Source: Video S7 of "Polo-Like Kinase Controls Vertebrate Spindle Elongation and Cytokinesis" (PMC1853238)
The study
The authors use fast-acting small-molecule inhibitors of Polo-like kinase 1 (Plk1), added at about the metaphase-to-anaphase transition, to study what this kinase does late in cell division without disturbing the earlier steps of mitosis.

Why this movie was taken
It is the inhibitor-treated case; an untreated cell of the same line is shown in a separate movie. It shows a PtK2 cell (rat kangaroo line) stably expressing GFP-alpha-tubulin, which labels microtubules, treated with the Plk1 inhibitor BTO-1 (used at 20 µM). The same field is shown in two panels: left, GFP-tubulin fluorescence (white on black); right, differential interference contrast (DIC, transmitted light, grey). Live imaging was on a spinning-disc confocal with a 100x objective at 37°C. The file has 112 frames. No clock or scale bar is visible in the first and last frames, and the frame interval is not stated. The exact frame at which the inhibitor was added is not given.

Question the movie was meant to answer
How do the microtubule spindle, the chromosomes and the cell shape behave over time in a dividing cell when Plk1 is inhibited?

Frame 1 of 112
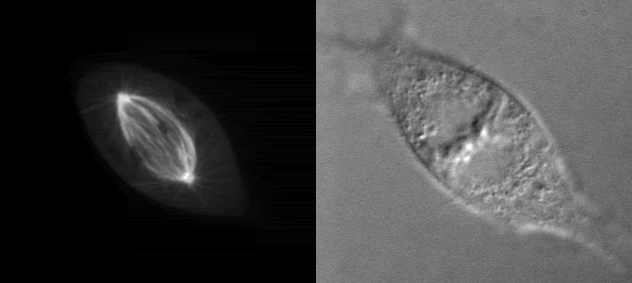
This PtK2 cell is in metaphase, holding its chromosomes under tension between two spindle poles. GFP-tubulin shows a bipolar spindle along the cell's long axis, with bright, focused poles where centrosomes organise microtubules. Thick bundles, probably kinetochore fibres, run inward from the poles, and several seem to stop near the equator, where they would meet kinetochores. Faint astral microtubules reach toward the cortex. In DIC the chromosomes form a band across the spindle's middle with no gap, so sister chromatids have not visibly separated. The cell has no furrow and remains elongated; PtK2 cells characteristically stay fairly flat in mitosis.

Normally, once every kinetochore is attached, the checkpoint is satisfied, APC/C activates separase, and cohesin is cut. Chromatids then move poleward (anaphase A), the poles separate (anaphase B), and overlapping midzone microtubules help position a RhoA-driven actomyosin ring that splits the cell.

Plk1 acts at centrosomes and kinetochores early, then concentrates on the midzone. Losing it from the start usually blocks cells before anaphase, hiding later roles, so BTO-1 is added only around anaphase onset. The movie asks which later steps still need it. The well-formed spindle shows that assembly is complete; whether the drug is already present cannot be told here.

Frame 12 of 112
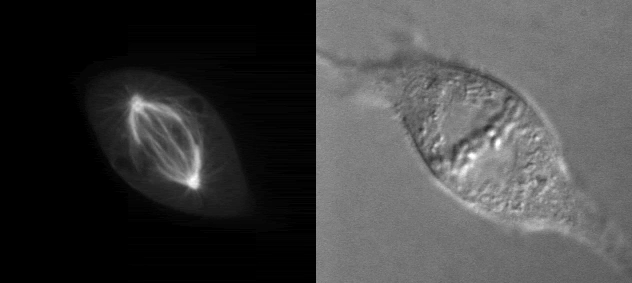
The cell is still in metaphase, balancing its chromosomes at the equator rather than separating them. In DIC they remain a single band with no cleared gap between sister sets, and no furrow indents the cortex. GFP-tubulin now supports the earlier reading of kinetochore fibres: along one flank, thick bundles from opposite poles stop short of each other at the plate, as expected where a chromosome's sister kinetochores are pulled both ways. Individual bundles shift while the spindle keeps its shape, consistent with normal microtubule turnover and small chromosome oscillations.

The poles draw slightly closer, by roughly 7%, mainly in the later part of the interval, and the nearby end of the cell also pulls in a little. That is opposite to anaphase B. Reduced outward force on the poles, mild cell rounding or a slight spindle tilt could each explain it, so I would not assign it to Plk1 inhibition. Both poles stay focused, with asters intact.

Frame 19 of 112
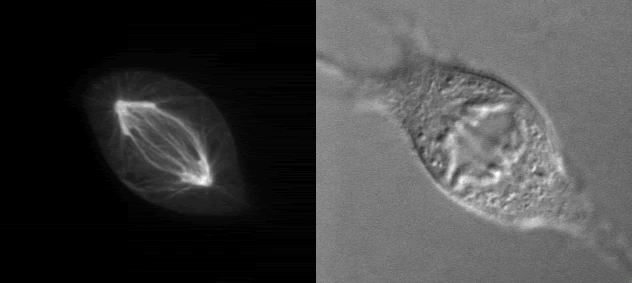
The cell has entered anaphase: its sister chromatids have parted and are being drawn to opposite poles. The chromosome band loosens, splits into two parallel sets by about frame 14, and a clear gap then widens between them. Such a synchronous split implies that APC/C has activated separase and cohesin has been cut. Kinetochore fibres shorten toward both poles, which is anaphase A, probably by depolymerising at kinetochores and poles.

Anaphase B overlaps with it: the poles move apart steadily by about 18%, reversing the earlier shortening. The spindle also swings toward the cell's long axis, perhaps through dynein pulling on astral microtubules. Long microtubules left between the chromosome sets are probably interpolar bundles whose sliding could help push the poles apart, but they show no compact midzone yet.

No furrow has formed. If BTO-1 is already acting, it has not prevented chromatid separation or early spindle elongation, but its timing is unknown.

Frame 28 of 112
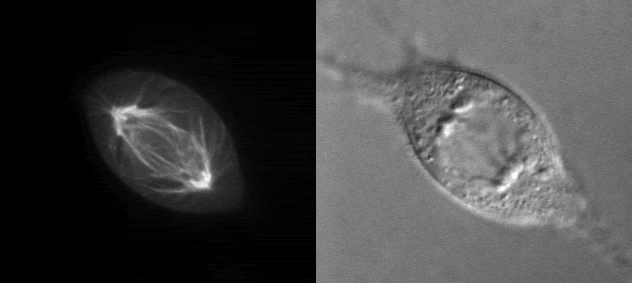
The cell completes most of anaphase A: each chromatid set reaches its pole and gathers into a compact mass. In DIC the trailing arms, still splayed into the interzone at frame 19, are drawn in by about frames 25–28, leaving a wide, granule-free space. Kinetochore fibres have correspondingly shortened to stubs near the poles.

Anaphase B, by contrast, has almost stopped. The poles hold nearly the same spacing, so the chromosomes now separate mainly by moving toward them. Asters lengthen, especially from the pole nearer the tapered end, whose microtubules sweep along the cortex; falling Cdk1 activity normally allows this growth.

The interpolar microtubules remain long, bowed and increasingly splayed, without a bright central band of overlap, and the equatorial cortex shows no furrow. Impaired midzone organisation and RhoA activation under BTO-1 could explain this, but without a time scale or the untreated comparison, it could still be too early for furrowing.

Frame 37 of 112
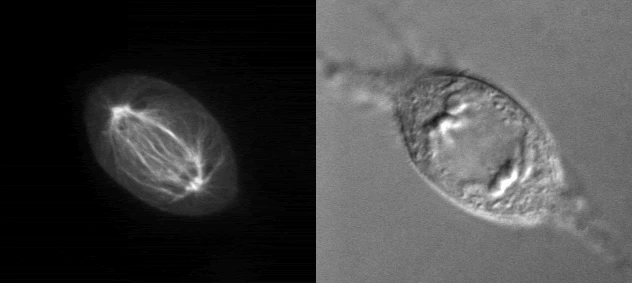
The cell has stalled in late anaphase: its chromosomes are parted, but it is neither elongating its spindle nor starting cytokinesis. The chromatid masses stay beside their poles at nearly unchanged spacing, and the poles, if anything, draw slightly closer. Anaphase B has therefore not resumed, so outward sliding or cortical pulling is probably weak or balanced by opposing forces.

The microtubules are still reorganising. The sparse, bowed fibres of the interzone become more numerous, straighter and roughly parallel, and by frames 34–37 bundles run almost from one chromosome mass to the other. Microtubule growth and bundling therefore continue. However, the bundles do not concentrate into a compact midzone at the equator, where PRC1 and centralspindlin would normally gather and recruit Plk1.

The equatorial cortex stays smoothly convex, without a furrow, while the ends of the cell body become blunter. Ongoing spindle remodelling without furrowing strengthens the case for failed RhoA activation by Ect2 under BTO-1, although neither protein is visible here and delay remains possible.

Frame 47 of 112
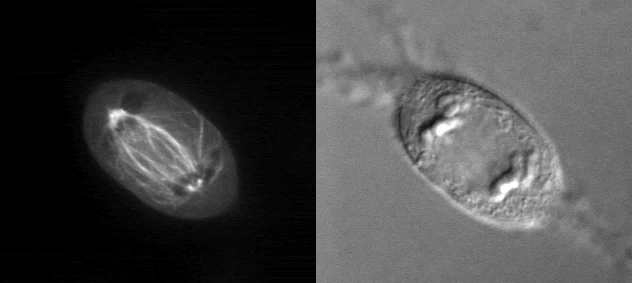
The cell remains stalled after chromosome separation, but its microtubules shift from asters into interzone bundles. The poles keep almost the same spacing, so anaphase B still has not resumed. Many fine astral fibres thin out, leaving a few long ones, including one reaching toward the cortex from the pole nearer the tapered end. That pole also dims and resolves into small bright spots, probably as it nucleates or anchors fewer microtubules, although a focus shift could contribute.

Between the chromosome sets, fibres gather into fewer, thicker bundles, most clearly along one flank. They remain long and bowed, without a compact equatorial overlap, so bundling alone has not built an organised midzone.

Tubulin-poor patches beside both poles sharpen and match the chromosome masses in DIC. The chromatin is excluding tubulin, perhaps as it compacts or begins to regain a nuclear envelope, which is not visible here. Mitotic exit may therefore be advancing without cytokinesis: one flank flattens slightly, but no furrow cuts inward.

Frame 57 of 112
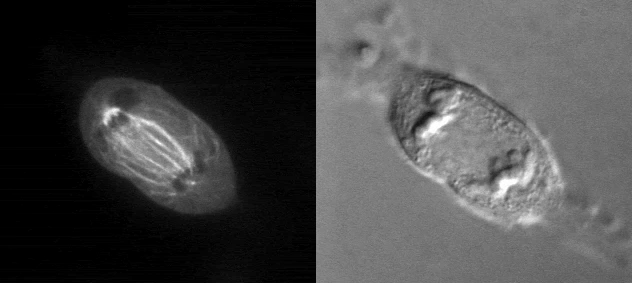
The cell now makes its first cortical deformation of mitotic exit: the equatorial flank away from the remaining long astral fibre goes from flat to slightly concave by about frames 52–54, then to a small, distinct notch by frame 57. The notch appears in both the DIC and GFP-tubulin outlines, roughly midway between the chromosome sets, so it probably reflects local actomyosin contraction. The opposite flank, on the fibre's side, flattens only a little and stays uncut. This weakens my earlier emphasis on failed RhoA activation: contractility may be delayed, reduced or lopsided rather than absent, through residual Plk1 activity or general cortical tension. Whether it becomes a true furrow is still open. Rounded blebs also start to appear on the extensions at the cell ends (frames 54 and 57).

Interzone microtubules keep bundling into long, near-parallel fibres spanning the chromosome sets, still without a compact midzone to focus a furrow signal. The pole nearer the tapered end loses its bright focus, and its long astral fibre fades to a faint stub. The chromosome sets creep apart by about 5% while the pole spacing hardly changes and the equator narrows by about 10%, so this is more likely slight cell elongation than resumed spindle sliding. The chromatin mass nearer the tapered end becomes more lobed, perhaps as it begins reorganising.

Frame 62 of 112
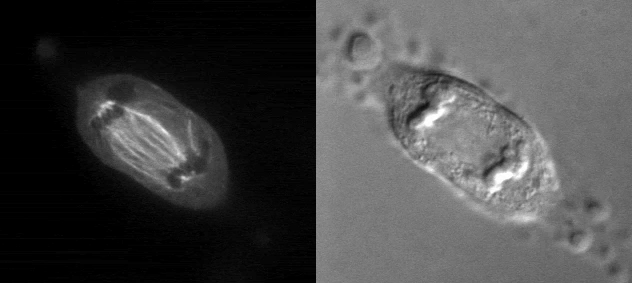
The cell loses its first sign of furrowing: the equatorial notch becomes shallower over frames 58–60, and that flank is nearly straight by frame 62. The opposite flank, beside the fibre near the tapered-end chromatin, flattens and by frames 60–61 is just starting to dip. The first contraction was therefore not sustained into an ingressing ring, probably because the equatorial RhoA signal was too weak or too poorly focused. This fits Plk1 inhibition but does not prove it.

Contractility is not absent, however. Rounded blebs appear and vanish from frame to frame around the extensions at both ends, and one bulges briefly from the cell margin at frame 60. Some contain faint GFP-tubulin, suggesting cytoplasm pushed out under pressure. Dividing cells often bleb at their poles, but actomyosin tension that is not confined to the equator, or drug stress, could contribute.

Interzone bundles still span the chromosome sets without a compact midzone, and spacing changes by only a few percent. A short fibre beside the set nearer the tapered end persists and brightens. That set now looks less lobed, so my suggestion of chromatin reorganisation at frame 57 was premature.

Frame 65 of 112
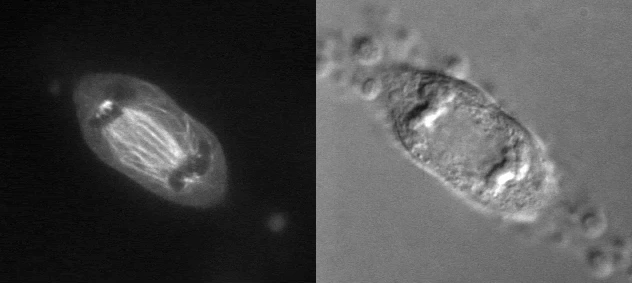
The cell remains undivided with its chromosomes parted, but it keeps adding microtubules to the interzone. The fibres between the chromosome sets become denser and less clearly separated. They end near the inner faces of the chromatin, while bright stubs remain on the polar side of the set away from the tapered end, probably kinetochore-fibre remnants. Frame 65 has a raised background, so I rely on fibre pattern rather than brightness. There is still no compact midzone, and the chromosome sets and poles move apart by only a few percent.

Outside the main array, fine fibres become clearer from frame 63 beneath the flank that has not notched before, on the same side as the short fibre near the other chromosome set, which gains neighbours. These could be new growth or fibres shifting into focus.

That same flank becomes slightly concave over frames 63–65, while the flank that notched at frame 57 finishes straightening. Equatorial contraction is therefore switching sides rather than simply dying away: it is probably weak and local, not organised as a ring around the whole equator. Blebs at both ends keep changing from frame to frame, so cortical contractility probably persists there too.

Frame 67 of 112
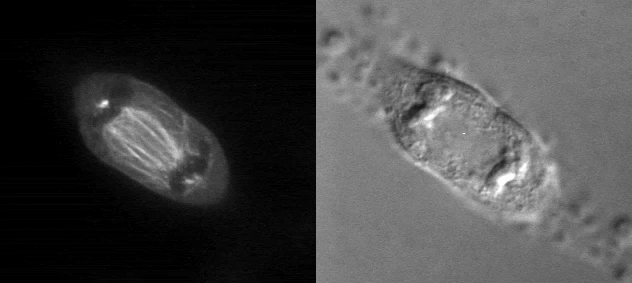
The cell is still held after chromosome separation, with no midzone forming and its chromosome sets moving apart by only a few percent. The clearest change is at the pole away from the tapered end: its cluster of bright stubs shrinks to one compact spot, mostly between frames 66 and 67. The last kinetochore-fibre remnants are probably disassembling and leaving the centrosome, although a small focus shift could look the same. The interzone bundles survive this loss, their ends stopping at the inner face of the chromatin, so most no longer visibly connect to that pole. They would then have little grip for pushing the poles apart, which fits the weak anaphase B.

The fine fibres beneath the flank that began to dip at frames 63–65 persist through all three frames, which makes them real microtubules rather than noise. That flank stays only slightly concave and does not ingress. A GFP-tubulin-containing bleb bulges from the cell end at frame 66 and is gone by frame 67, so cortical pressure is still being released at the ends.

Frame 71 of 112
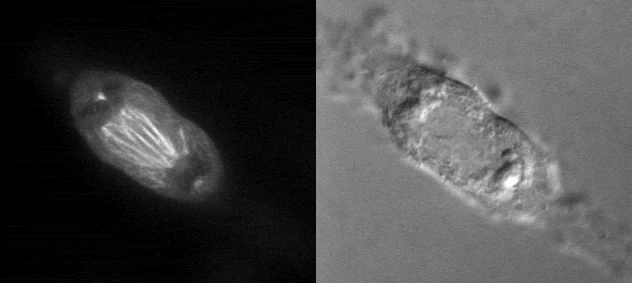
The cell deepens its one-sided equatorial contraction on the flank that began to dip at frame 65, opposite the flank that notched and relaxed around frame 57. This flank curves in gradually over frames 68–70, and by frame 71 it forms a distinct indentation in both the GFP-tubulin and DIC outlines, midway between the chromosome sets. The first-notched flank stays almost straight, so this is not yet a ring closing from both sides. Frame 71 is slightly refocused, and the earlier notch did relax, so whether this one lasts is still open.

Near the indentation, peripheral microtubules persist, and a short bundle running from beside the set nearer the tapered end becomes clearer. Such fibres could deliver RhoA activators locally and explain the lopsidedness, but that is a guess, and the frame 57 notch formed on the side without this bundle.

The pole beside that set shrinks from a branched focus to a small spot, probably by losing kinetochore-fibre remnants, though refocusing contributes. The chromosome sets and poles now draw apart by roughly 5% before the refocusing. The interzone bundles hardly lengthen and still lack a compact midzone, so the movement probably comes from the cell lengthening as its waist narrows more than from sliding within the array.

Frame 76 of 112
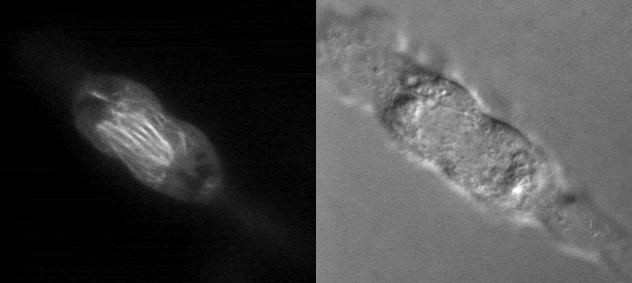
The cell turns its one-sided notch into a true, though still shallow, furrow. The leading flank keeps curving inward through frames 72–76 instead of relaxing. By frames 75–76 the other flank, which had notched first at frame 57 and then straightened, becomes concave again in GFP-tubulin and less clearly in DIC, giving the cell a faint waist between the chromosome sets. Equatorial actomyosin is therefore probably contracting on both sides at once for the first time, so BTO-1 has delayed or weakened furrowing here rather than abolishing it, perhaps through residual Plk1 activity or a Plk1-independent cue.

Microtubules regrow in the periphery: from frame 72 fine fibres build up between the pole away from the tapered end and the leading furrow, and that pole's compact spot draws out into a short streak. These could be new astral-like microtubules that help signal to the cortex, though refocusing may contribute.

Interzone bundles still lack a compact midzone. The chromosome sets continue to move outward, by several percent, and on the tapered side the chromatin starts to leave the bundle ends behind, so these bundles are probably not what pushes it. The chromatin nearer the tapered end becomes less distinct in DIC, possibly decondensing or leaving focus.

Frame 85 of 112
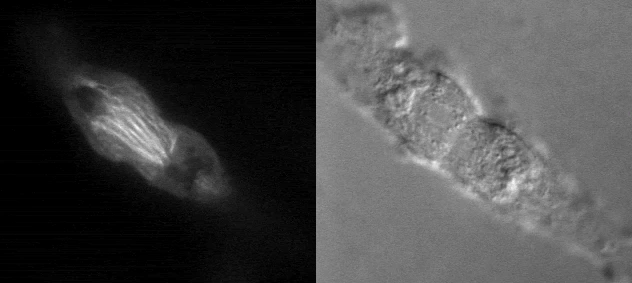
The cell pushes its weak furrow into clearer ingression, mostly between frames 83 and 85. Through frames 77–83 the leading notch deepens only slowly. By frame 85 both flanks bend inward in the GFP-tubulin outline, and in DIC a boundary crosses the waist. On one side of it lies the smooth, granule-poor interzone, on the other the granular half near the tapered end, so it may be the edge of organelle exclusion as well as the furrow folding the surface; it is not a completed cut. Equatorial actomyosin therefore still contracts, late, in the presumed presence of BTO-1.

The furrow appears to gather microtubules: the interzone bundles draw closer together, and the short bundle by the leading notch ends up against their ends. They still cross the waist without a compact midzone, so furrowing is advancing without one.

The chromatin-associated clearing away from the tapered end becomes rounder and shifts outward as the cell body lengthens modestly. Spacing thus keeps growing slightly, by about 4%, probably through cell elongation rather than resumed spindle sliding, because the bundles themselves do not lengthen. Diffuse tubulin collects beyond the other chromatin set, perhaps an early interphase-like array.

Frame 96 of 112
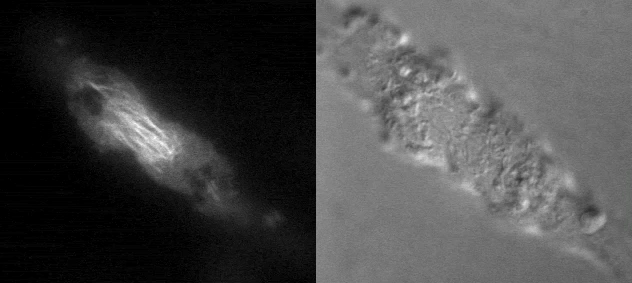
The cell keeps its waist but shifts the contraction from one flank to the other instead of closing a ring. The leading notch relaxes unevenly after frame 85 and that side is only shallowly concave by frame 96. The opposite flank, which made the first notch at frame 57, meanwhile cuts in more deeply from about frame 87 and stays clearly concave through frame 96, most strongly at frame 95 when bulges on either side exaggerate it. The waist is no wider at frame 96 than at frame 85. In DIC the sharp line of frame 85 softens by frame 87, partly from refocusing, but the border between smooth interzone and granular cytoplasm still crosses the waist through about frame 95. Equatorial actomyosin is therefore still pulling, but probably through local, shifting RhoA activity that is never strong on both sides long enough to close.

The short bundle by the leading notch folds into the interzone ends by about frame 91. The interzone bundles then become less distinct against brighter diffuse tubulin by frames 94–96, perhaps as they loosen, though focus contributes. No compact midzone appears.

Beyond the lobed chromatin nearer the tapered end, short fibres recur, probably centrosomal regrowth. Bulges form beside the waist at frames 94–95, and a large GFP-tubulin-containing bleb forms at the tapered end by frame 96, so cortical pressure is released both there and near the equator.

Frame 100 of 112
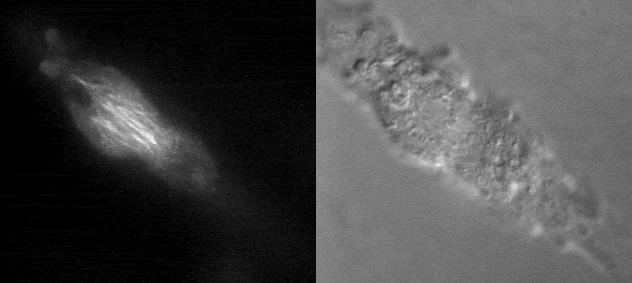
The cell stays undivided but keeps a one-sided contraction. The flank opposite the frame 85 leading notch stays clearly concave through frames 96–98, next to a small bulge toward the chromatin away from the tapered end, while the other flank is almost straight. By frames 99–100 this concavity is shallower, and no sharp boundary crosses the waist in DIC, although these frames are refocused. Equatorial tension thus persists on one side without closing a ring.

The interzone bundles are sharp again at frames 97–98, so their indistinctness at frame 96 was mainly focus, not the loosening I suggested. They still run as long parallel fibres and end abruptly a little short of the chromatin nearer the tapered end, with no compact midzone. Short fibres beyond that chromatin gather into a small cluster by frame 98, supporting centrosomal regrowth; their fading by frame 100 accompanies a focus change. At the other set, a fibre hugging the rounded chromatin persists throughout.

The large bleb at the tapered end has gone by frame 97, and two GFP-tubulin-containing blebs bulge at the opposite end by frame 100. Cortical pressure is thus still being released at the ends, probably by actomyosin tension that is not focused at the equator.

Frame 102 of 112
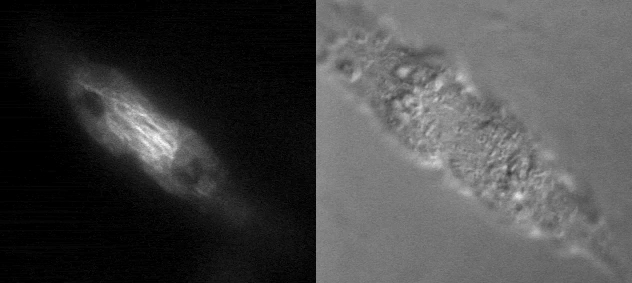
The cell still holds a weak equatorial contraction without dividing. The flank opposite the earlier leading notch stays concave through frames 101–102, with a small indentation at the same place in DIC, while the other flank dips only slightly at frame 101. No boundary crosses the waist, so actomyosin tension persists but is probably too weak or poorly anchored to ingress.

The interzone bundles remain long and parallel, with no compact midzone. Several curve together at the chromatin nearer the tapered end, where the array stops along a fairly sharp edge. At the other set, the fibre hugging the rounded chromatin now appears continuous with the bundles, so some microtubules probably pass around the chromatin toward its polar side.

The tubulin cluster beyond the lobed chromatin is visible again, so its fading at frame 100 was mainly focus; this favours persistent centrosomal microtubules. The two blebs at the opposite end give way to one at frame 101 and none by 102, so cortical pressure release there remains transient.

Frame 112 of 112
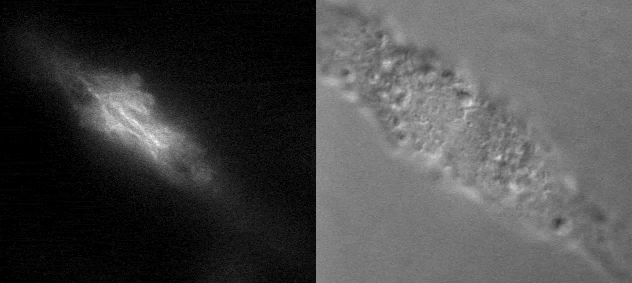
The cell ends the movie undivided, its weak equatorial contraction competing with bulging cortex nearby. The flank opposite the frame 85 leading notch stays concave through about frame 111 and is nearly straight at frame 112. Broad GFP-tubulin-containing bulges appear beside the waist on that flank at frame 105, and on the other by frame 112, where they exaggerate the dip next to them. Like the smaller bulges of frames 94–98, these lie well away from the cell ends, probably because actomyosin tension is spread over the cortex instead of focused in a ring. DIC shows a short crease at the bulging flank at frame 112, but no boundary crosses the cell.

Interzone bundles remain long and parallel through frame 110; by frame 112 only a few are distinct, largely because the focal plane has changed. None forms a compact midzone.

Overall, chromatids separated and moved poleward, but the spindle elongated only briefly. The chromatin masses later drifted farther apart without matching growth of the interzone bundles, and furrowing came late, swapped flanks and never closed. This fits Plk1 supporting spindle elongation and focused RhoA activation, although neither RhoA nor the timing of BTO-1 addition is visible, and later division cannot be excluded.

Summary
A dividing cell normally cuts cohesin, draws sister chromatids to the poles, pushes the poles apart, and organises a midzone that helps focus RhoA and an actomyosin ring at the equator. In other cells Plk1 acts in that last link by helping recruit the RhoA activator Ect2 (PMC2680334, PMC2680336). Here the PtK2 cell holds a bipolar metaphase spindle at frame 1, and its chromatids part by about frame 14. The spindle lengthens by about 18% by frame 19, and the chromatids reach their poles by frame 28. Pole spacing then stays flat to about frame 52. Asters shrink through frames 37–67 while long parallel bundles fill the interzone. From about frame 45 the chromatin masses drift apart again, ending almost half as far again from each other by frame 79, while the bundles hardly lengthen. One flank notches at frame 57 and relaxes by 62–65. The opposite flank then dips from frame 63 and leads the furrow at frames 71–85. Both flanks curve in by frame 76, but after frame 85 the leading flank relaxes while the first-notched flank cuts in again and stays concave to about frame 111. The cell is still undivided at frame 112.

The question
Under BTO-1, the chromosomes separate and move poleward (frames 14–28), so any drug acting then did not block these steps. The spindle elongates only briefly, and the later chromosome drift accompanies a narrowing, lengthening cell. The cell body stays smooth at first, then makes a late, lopsided waist that swaps sides and never closes. In the paper's untreated cell of the same line, the poles move apart by almost 80% within about 22 frames of anaphase onset. A furrow shows on both flanks by about 20 frames after onset and narrows to a thin bridge by 40; here the first notch comes about 43 frames after onset. If the two movies share a frame interval, which is not stated, contraction is about twice as late as well as unstable. The untreated spindle also shows long interzone bundles that gather tightly only as its furrow closes, so the lack of a compact midzone here may partly follow from failed furrowing. Whether Plk1 loss is the cause is only partly answered: this is one treated cell and one untreated cell, with no time scale and no addition frame, and focus shifts weaken the late frames.

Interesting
1. Contraction alternates between the two flanks (frames 57, 63–85, 87–111). The first notch lies away from the short peripheral bundle and the second beside it, so local microtubules alone do not explain the side. In human cells, Ect2 targeted to one part of the equatorial membrane gives one-sided furrows that fail to finish (PMC5177604), so weak, patchy Ect2–RhoA activity is one possibility, incomplete Plk1 inhibition another. Confidence: high for the switch, low for the cause. Test: image a RhoA reporter with tubulin across BTO-1 doses.

2. The chromatin masses keep separating after the spindle stalls, while the interzone bundles keep nearly the same length and the tapered-side chromatin leaves their ends (frames 45–90). Cell elongation or pulling from outside the array may move them rather than midzone sliding. Confidence: fairly high for the pattern, moderate for the interpretation. Test: photobleach marks on the bundles to look for sliding, localise PRC1 and KIF4A, and cut the bundles by laser.

3. GFP-tubulin-containing blebs form at the cell ends, then bulges appear beside the waist (ends from about frame 54, waist from about 94). Actomyosin tension may be unfocused, though normal polar blebbing or drug stress is possible. Confidence: high for the blebs, low for the cause. Test: image myosin II and RhoA in solvent controls and with a second Plk1 inhibitor, then lower contractility mildly.

